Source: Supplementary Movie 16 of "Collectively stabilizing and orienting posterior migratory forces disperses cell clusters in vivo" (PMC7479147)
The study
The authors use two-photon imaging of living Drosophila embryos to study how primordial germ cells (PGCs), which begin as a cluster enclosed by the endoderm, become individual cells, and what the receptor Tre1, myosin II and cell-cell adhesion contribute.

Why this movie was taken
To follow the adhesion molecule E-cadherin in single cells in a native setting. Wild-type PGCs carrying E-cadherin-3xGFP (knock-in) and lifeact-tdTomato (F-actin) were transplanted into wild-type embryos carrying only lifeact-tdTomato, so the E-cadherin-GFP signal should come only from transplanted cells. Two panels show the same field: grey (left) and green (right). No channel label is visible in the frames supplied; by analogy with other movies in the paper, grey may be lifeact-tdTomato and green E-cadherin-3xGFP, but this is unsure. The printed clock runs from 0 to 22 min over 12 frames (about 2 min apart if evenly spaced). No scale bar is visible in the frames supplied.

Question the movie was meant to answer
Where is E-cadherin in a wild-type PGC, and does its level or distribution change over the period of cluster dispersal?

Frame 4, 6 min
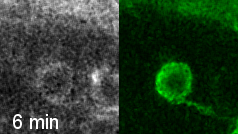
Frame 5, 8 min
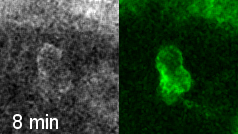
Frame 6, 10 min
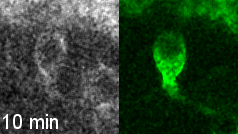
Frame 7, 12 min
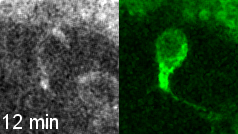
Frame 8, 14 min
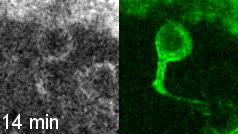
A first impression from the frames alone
An E-cadherin-rich zone may stay fixed in the tissue while the cell moves past it and turns it into the tail. Seen: at 6 min, before the cell elongates, E-cadherin is brightest on the flank away from the tether. At 8 min the bright zone is at almost the same place in the field, now the waist flank. At 10, 12 and 14 min the bright neck, stalk and foot still lie close to it, with only a small rearward shift, while the front advances by more than a cell radius. Inference: what looks like E-cadherin moving rearward in the cell may be a patch that is nearly stationary relative to its surroundings, as expected if a cortex coupled to neighbours through adhesion does not slip. The tail would then form where the cell was already holding on. This links the brief early bias to the later tail, which the notes treat as separate events. Two-minute sampling cannot prove that it is the same patch.

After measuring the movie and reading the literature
Sticky patch stays put while germ cell advances
In one migrating fly germ cell (1 of 1 usable) the brightest E-cadherin spot stays within about 3 micrometres of one place in the image for 8 minutes while the cell front advances about 15 micrometres, but the whole rear also stays put, so this looks like an ordinary held-back tail and does not show that one molecular patch was fixed in the tissue.

The decisive test, marking one E-cadherin patch and following it against host membranes, cannot be run on these files, and the tests that could be run mostly go against a single fixed patch. What follows rests on one cell.

A transplanted Drosophila germ cell rounds up, elongates and leaves a tail. The first reader proposed that a patch rich in E-cadherin stays fixed in the tissue while the cell moves past it, and so becomes the tail.

The positions hold up. From 6 to 14 min the E-cadherin maximum stays within 7.6 pixels, about 2.9 micrometres, of its 6-min place (scale), while the front advances 40 pixels, about 15 micrometres. The 6-min bias away from the tether is above noise.

Identity and cause are not shown. The bias pointed elsewhere 2 min earlier, turning about 106 degrees while the hottest spot jumped 20 pixels. The whole rear is nearly stationary: the left edge barely moves while the opposite side collapses from x=73 to x=45, so any bright rear feature would look fixed. The pool is not closed: signal in the fixed region halves from 8 to 14 min and nearly vanishes by 16 min, while a bright rear rim travels with the body. The 6-min rim pattern predicts later intensities only weakly, and a fixed box shows no steady build-up. Clipping adds brightness. Drift is only loosely bounded; at face value it would raise the spot's rearward movement to about 4.7 micrometres.

None of four other movies repeats the claim. In Movie 17 a bright patch lasts from 6 to 10 min but moves about 10 pixels and makes no tail. In Movie 3 the retained tail's F-actin hot spot is dragged from (114,83) at 6 min to (137,63) at 22 min. In Movie 10 a myosin-bright tail looks held, then withdrawn (by eye).

One observation remains: the neck forms along the flank that was brightest just before, not at the old tether. That is a two-frame link.

The paper reports E-cadherin enriched in tails and later at the posterior, rear cortex contracting into tethering foci, and a model with tails held at the cluster centre. It shows this cell without the 6, 8 and 14 min frames. A later study of fly germ cells found rear myosin flowing backward at about the cell's own speed, which implies a cortex nearly still in the tissue. Zebrafish work showed E-cadherin supplying friction against cortical flow. A near-stationary E-cadherin-rich rear is what known biology predicts. I rate it a new example of a known kind.

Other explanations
1. One E-cadherin-rich cortical patch coupled to neighbours seeds the tail and persists to 14 min (about 15%). For: at most 2.9 um displacement; nearest rim point at 8 and 10 min. Against: weak rim-pattern match, 20 px relocation from 4 to 6 min, no steady build-up in a fixed box, material leaving the zone, no tissue reference, one cell.
2. Rearward transport clearly faster than cell advance (about 10%). For: cortical actin in fly germ cells flows faster than the cells migrate; the drift-corrected estimate would allow up to 4.7 um rearward movement. Against: the maximum moves only a few px rearward in the image. Rear myosin flow on a par with cell speed implies near-zero speed in the tissue, so rearward flow in the cell and a stationary cortex can be one motion seen in two frames.
3. Tissue drift or registration makes it look fixed (about 5%). Band-passed correlation gave (y,x) shifts 0,0; -2,0; 1,0; -4,0 px over 6-14 min with correlations 0.43-0.54, and the cell itself contributes. An imposed shift was recovered in grey on all these intervals. Drift of a few px cannot be excluded.
4. Thin-neck optics and clipping brighten the neck. Likely contributes, but cannot explain the rear-bright rim at 20-22 min with the tail gone.

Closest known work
PMC9473612 (passages opened), nearest: Drosophila PGCs use retrograde cortical flow coupled to the environment; actin flow is faster than cell speed and rear myosin flow is on a par with it, i.e. (my inference) nearly stationary in the tissue. Same: cell type and principle. Differs: actin and myosin, not E-cadherin; nothing in the passages on where a tail starts.
PMC7588466 (passages opened): zebrafish PGCs; E-cadherin couples cortex to neighbours, adds friction and itself flows backward more slowly than actin. Differs: species, bleb migration, front rather than tail.
PMC7479147 (source, opened): E-cadherin-enriched tails and posterior foci; no tissue-frame tracking found.
PMC13273321 (passages opened): adhesion model and E-cadherin overexpression in fly PGCs; passages read do not track a tail or patch.
PMC2557050 (Kunwar 2008): not in the open collection, so not read.
Left as new: only the one-cell, two-frame link between the 6-min bright flank and the side on which the neck forms.

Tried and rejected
Plain phase correlation for drift gave zeros that were not credible and was dropped; band-passed correlation recovered imposed shifts in grey for most intervals (not 4 min to 6 min earlier steps reliably) but not dependably in the host-tissue crop. Tether ridge as tissue landmark was too faint for sub-5-px use. Automatic body masks merged with host tissue from 16 min, so later rim values used a disc around a centre placed by eye. Movie 3 tracking failed on most frames with the first mask and was redone. Movie 10 was judged by eye only. An earlier reading that the Movie 17 patch stays put was dropped: its maximum moves from (32,28) to (29,38) in 4 min.

